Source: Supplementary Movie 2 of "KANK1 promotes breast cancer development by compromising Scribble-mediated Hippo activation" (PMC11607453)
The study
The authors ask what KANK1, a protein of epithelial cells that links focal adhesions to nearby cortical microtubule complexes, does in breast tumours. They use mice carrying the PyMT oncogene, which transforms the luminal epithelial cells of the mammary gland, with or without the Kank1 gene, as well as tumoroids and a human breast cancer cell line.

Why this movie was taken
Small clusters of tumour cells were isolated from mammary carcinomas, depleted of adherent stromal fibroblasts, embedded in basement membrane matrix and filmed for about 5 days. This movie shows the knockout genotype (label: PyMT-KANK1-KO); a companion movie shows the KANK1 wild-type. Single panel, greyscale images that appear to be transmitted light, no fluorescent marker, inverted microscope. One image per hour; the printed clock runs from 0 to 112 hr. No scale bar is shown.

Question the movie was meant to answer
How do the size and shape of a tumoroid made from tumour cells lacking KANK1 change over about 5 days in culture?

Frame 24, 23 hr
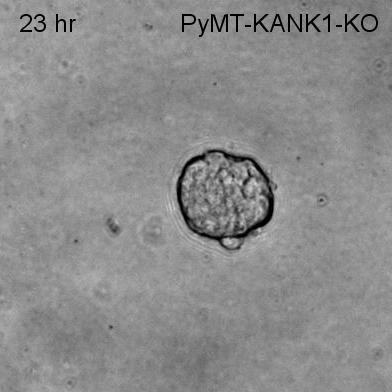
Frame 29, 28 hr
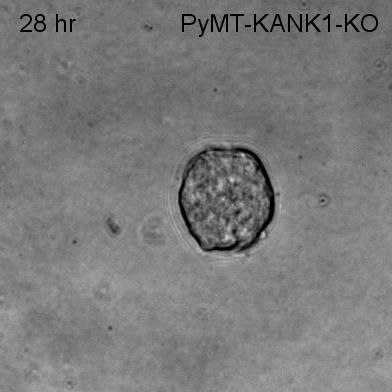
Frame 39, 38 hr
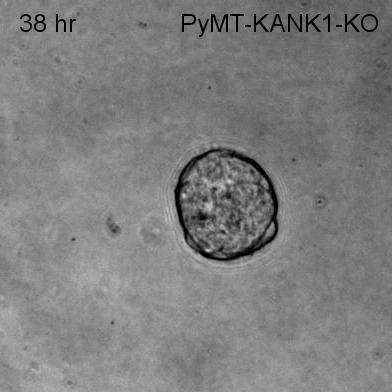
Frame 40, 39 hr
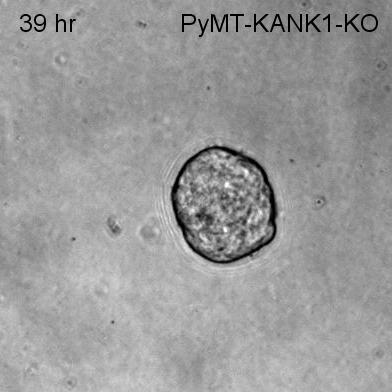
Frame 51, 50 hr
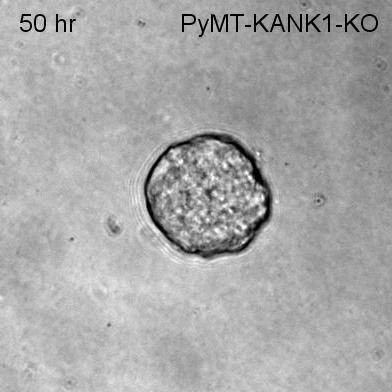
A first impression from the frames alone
Surface bulges tend to form at the rear of a tumoroid that changes direction. Seen: up to about 64 hr the body shifts up and left, and many bulges lie on the opposite side (lower pole at 16 and 22-23 hr, lower right flank at 35-38 hr, right flank at 57 hr, lower right lens at 64 hr). After about 73 hr the body moves downward, and the largest bulges lie at the upper pole or upper right shoulder (79-84 hr and 102-107 hr). The side being advanced is usually smoother. Established: migrating cells and clusters in other systems often have a contractile rear. Inference: the caps could be retracting rear cells of a cluster that moves as a unit, not random rounding; loss of KANK1 might raise rear contractility, but this is a guess. Exceptions: the film at the upper left around 9-12 hr, the upper right lens at 41 hr, the right cap at 70-71 hr and the lower-pole tip at 89 hr. The notes describe single caps and lopsided growth but not this relation.

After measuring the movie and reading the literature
Tumoroid bulges do not reliably mark the rear
In the one filmed tumour-cell cluster lacking PyMT-tumour KANK1, short-lived surface bulges lay clearly at the back in 37 to 43 of 101 hourly images and clearly at the front in 24 to 34, a difference that chance can explain, and after about 40 hours they mostly stayed on one side of the picture while the cluster changed direction.

What cannot be tested comes first. There is no cell or myosin marker and one tumoroid per genotype, so rear contractility and any role for KANK1 stay untested. What can be tested is whether bulges sit at the back of this tumoroid.

The ingredients are real. The tumoroid bulges repeatedly. Its core moves up and left until about 60-75 h, then down, up and down again. Gel debris drifts and shears while dust on the optics stays still, but gel motion accounts for only a minority of the shift to 64 h, so the tumoroid does move through its matrix.

The relation is not established. Of the seven episodes the reader named, three or four are clearly at the rear: 16, 79-84, 102-107 and, in one version, 22-23 h. The bulges at 57 h are on the front side. Weighted by bulge size, the mean cosine over 8-106 h is -0.01 to -0.04 for velocity over +-3 h, no different from time-shifted bulge records. The test can see an effect: planted rear bulges of modest strength were found in 78% of trials, stronger ones always. Core or whole outline, small or larger bulges, the answer holds.

Some measurements lean the other way. Counting hours without weighting, 37-43 of 101 are clearly rear and 24-34 clearly front. The last stretch, 73-107 h, is rear-biased within its own window (p 0.00-0.04). But it covers two motion cycles, and the best 34-hour window in time-shifted records is as rear-biased in 30-51% of cases. PyMT wild-type and MCF7 knockout each show a rear lean in one velocity window or more but not in others; MCF7 TAZ-rescued cells lean to the front, and MCF7 wild-type hardly bulges. A weak bias is therefore not excluded.

What is firmer is the side of the picture. Over 40-107 h bulges concentrate at the upper right (resultant 0.38, p at most 0.003). The earlier lower-pole preference is not significant. At 57-73 h that region lies on the front side, and after the turn near 73 h it lies at the rear. A lumpy surface region that the body turns away from would explain the reader's impression. Focus or lighting asymmetry could contribute and was not excluded.

The source paper measures only tumoroid size and Ki67; Fig. 3 and Supplementary Fig. 13 show stills and growth curves (text). Organoid movement through Matrigel is already described, as is rear contractility in neural crest clusters. Nothing new is established here.

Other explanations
1. Contractile rear of a cluster moving as a unit, about 0.08. For: 16, 79-84, 102-107 h; slight unweighted lean. Against: size-weighted null, front-side bulges at 57 and 70-71 h, no consistent repeat. Mechanism untested.
2. Rear bulging that starts late (after about 73 h), about 0.12. For: -0.25 to -0.33. Against: two motion cycles, searched p 0.30-0.51.
3. A weak rear bias below kappa 0.5, about 0.1: not excluded (78% power at 0.5).
4. Geometric coupling (a lump leaving and rejoining shifts the centroid). For: MCF7 KO sign reversal between past and later motion. Against: a synthetic cap moves the core at most 0.26 px (cap added to a fixed disc only); core and whole-outline results agree.
5. Gel or stage drift: contributes a minority of the motion; rejected as main cause.
6. In-plane rotation carrying bulges: late texture correlation is about 0.2, near unrelated frames (mean 0.16, max 0.21), so untestable late; steps are mostly within about 5 deg/h where correlation is 0.3-0.6.
7. Lighting or focus tilt making the upper right look lumpy: not excluded; would need the dish turned. The late upper-right rim is dark and thick, and so is the right rim in PyMT WT.

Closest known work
Nearest opened: PMC6514079 (passages): chicken intestinal organoids in Matrigel; about one in ten migrates at 10-20 um/h and most others rotate; ROCK inhibition did not abolish migration. Same: whole organoids moving through the gel. Differs: normal gut; no rear bulges in the passages read. What would be left as new is the bulge-at-rear relation, and that is not established here.
PMC12822358 (passages): rear contractile cable in neural crest clusters, citing Shellard 2018. Same: proposed mechanism. Differs: chemotaxis, cable known from direct study.
PMC10163820 (passages): MMTV-PyMT organoids invading collagen; RhoA active in leader cells (FRET in MCF7). Differs: RhoA at the front.
Abstract openings only: PMC10903482 (back-and-forth and rotational migration in human mammary organoids); PMC11217342 (KANK1-mediated microtubule/talin link and local contractility).
No paper tying KANK1 to rear bulges appeared in eight searches.

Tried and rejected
Masked phase correlation for drift mixes fixed dust with gel, replaced by single-bead tracking. Gradient mask swallowed halo and debris, replaced by a closed polar minimum-cost outline. In a check the main-movie columns core-gel, full-gel, full-gelaff and net displacement used wrong signs and are discarded; a check replaces them. Checks failed with errors; a check replaces a check. Late texture rotation inconclusive. Windows past 6, +-1, +-3, +-8 and future 6 h gave no size-weighted rear bias over the whole movie (output cut for the second bulge size; a check covers it without a null).

